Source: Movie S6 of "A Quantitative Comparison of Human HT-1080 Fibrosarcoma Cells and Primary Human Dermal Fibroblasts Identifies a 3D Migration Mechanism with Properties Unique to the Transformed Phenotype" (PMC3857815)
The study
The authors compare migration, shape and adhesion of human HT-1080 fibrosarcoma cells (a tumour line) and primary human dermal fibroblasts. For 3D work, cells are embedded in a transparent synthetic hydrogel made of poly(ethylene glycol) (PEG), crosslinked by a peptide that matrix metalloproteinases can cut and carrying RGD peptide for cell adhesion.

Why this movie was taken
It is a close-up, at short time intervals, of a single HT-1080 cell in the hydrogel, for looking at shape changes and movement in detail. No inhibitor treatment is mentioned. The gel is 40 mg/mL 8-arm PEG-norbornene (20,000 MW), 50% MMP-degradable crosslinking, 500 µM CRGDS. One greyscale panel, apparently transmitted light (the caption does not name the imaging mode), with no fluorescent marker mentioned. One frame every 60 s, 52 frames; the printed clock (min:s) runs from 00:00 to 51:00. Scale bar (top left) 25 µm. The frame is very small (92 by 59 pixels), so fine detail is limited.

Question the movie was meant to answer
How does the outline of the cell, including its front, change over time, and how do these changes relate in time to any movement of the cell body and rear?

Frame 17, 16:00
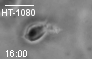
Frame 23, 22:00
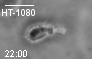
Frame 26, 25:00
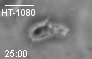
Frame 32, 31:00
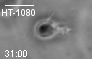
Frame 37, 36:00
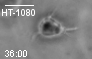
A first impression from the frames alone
Dense cytoplasm jumps into the arm, then stops at one place in the gel, where the neck later pinches. Seen: between 20:00 and 21:00 a dense plug appears ahead of the body, first separated from it by a paler gap and joined to it by 22:00. Its sharp front edge then hardly moves from 21:00 to 25:00 while the rear comes up and the clear, smooth arm ahead grows and broadens. By 26:00-27:00 a narrow neck lies at about the same place and the dense contents have withdrawn. Inference: dense contents may have jammed at a part of the gel not opened wide enough, so the first transfer failed and a later one (29:00-36:00) succeeded. A smooth, blunt, clear arm in front of a dense plug also resembles the compartmented, pressure-driven protrusions described for other cells in 3D matrices. A plug moving into focus from another depth could mimic the jump.

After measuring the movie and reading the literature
Dark bulge stalls at the arm's base
In one tumour cell moving through a gel, a dark bulge about 5 µm wide appeared within a minute at the base of the front arm, stayed almost still for about four minutes while the rear advanced and the arm ahead swelled, then faded, and the cell body passed the same place about five minutes later.

The first thing to say is what could not be tested. This is one event in one unlabelled cell. Nothing in the movie shows what the dark patch contains, how wide the gel space is, or what the pressure was.

The event itself is real in the pixels. For 21 frames the base of the front arm stays pale (128-138); between 20:00 and 21:00 it falls to 97, the largest one-minute drop there in the film. The patch is about 3.5 by 5 µm. It was not fully cut off at first: a grey bridge already crosses the bright body rim at 21:00. Its front then creeps only 1.1 µm in four minutes, while the rear boundary advances about 4.3 µm and the bright arm nearly doubles in area. By 27:00 the patch has faded; whether it slid back is unclear, because the edge is weak. The dark front passes the old stop point at 31-32 min. A neck lies near that point at 26:00-27:00, about four pixels high. Drift, spliced frames and a whole-field focus change do not explain this.

Two measurements speak against a simple transfer of dense contents. The body lost three times more darkness than the patch gained, and the body rim lost sharpness in the same minute, as if the cell changed shape or depth. In Movie S7 a similar blob darkens one plane for about 30 s while another brightens, so darkness is not a safe measure of density. A bulge, fold or lobe turning into focus therefore keeps a probability of 0.35.

The full sequence was found in none of the three other movies opened. S7 shows a slow dark front behind a clear arm in all three planes, so that part is not peculiar to this cell. S5 shows no separate plug, and S3 is too slow to test.

My best reading, an inference at 0.5, is a contraction-driven bulge held at a neck fixed to the matrix. The paper already says much of this: bulges form as the body contracts, and folds in this movie stay fixed relative to the matrix. Figure S6U prints these frames with the patch visible but unmentioned. The nearest outside paper that I opened shows an HT1080 protrusion ahead of a pore, with the main mass influx at nuclear passage. What is left as new is a brief, apparently failed first entry. A jam in the gel and an active cortical ring predict the same pictures, so the cause stays open.

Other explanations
1. Optical contrast of a local bulge or fold, or a lobe turning into focus, without transfer of dense contents: 0.35, raised after rechecking. For: body-rim sharpness fell from 34.6 to 28.2 in the very minute of the jump; the darkness budget fails by about three to one; in S7 a blob of about 30 s darkens one plane (minimum 69 to 14) and, less, a second, while the third brightens on average (108 to 125); bulges at the front of this cell at 01:00-05:00 are also dark and come and go. Against: the patch lasts 4-5 min, has a sharp edge, is bridged to the body, and background sharpness is steady.
2. Passive jam where the gel was not open enough (the first reader's idea): about 0.25 in all, counted inside the best explanation. For: the body later passes that point, 1 of 1. Against: an active constriction predicts the same; the gel is not imaged.
3. Compartmented pressure from a nuclear piston: 0.05. For: smooth blunt arm ahead of a dark front. Against: no nucleus or pressure data, and the arm is mottled before 20:00.
4. Stage drift, whole-field focus jump or spliced frames: below 0.03.

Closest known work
Nearest: PMC3857815 (source, opened in part): same cell and event; reports bulge, rear advance and matrix-fixed folds. Left as new: the plug's sudden appearance, its near-standstill and its fading before the body passes.
Nearest outside: PMC6089916 (opened): an HT1080 cell with active RhoA in collagen sends a bleb through a pore, the bleb becomes a growing pseudopod, and the largest mass influx comes at nuclear passage. Same: protrusion ahead of a neck and delayed main transfer. Differs: fibrous collagen, induced amoeboid state, mass measured; no brief plug that fades in the passages read.
PMC6391022 (one passage): cytoplasm flows into blebs of zebrafish germ cells; no matrix neck.
PMC6158345 (passages): review citing nuclear-piston lobopodia; the primary papers were not found and not read.
PMC7480866 (abstract only, not opened): model of rear-squeezing through matrix.

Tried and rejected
Whole-field drift, splice and focus jump: checked and rejected. Darkness budget as proof of transfer: came out against (body -1510, plug +451). Body-rim sharpness as a local focus check: came out against, falling in the same minute. Automatic tip position, column widths and rear positions after about 30 min were unreliable and not used. A first S7 region missed the blob and was replaced. Searches did not return the nuclear-piston papers.

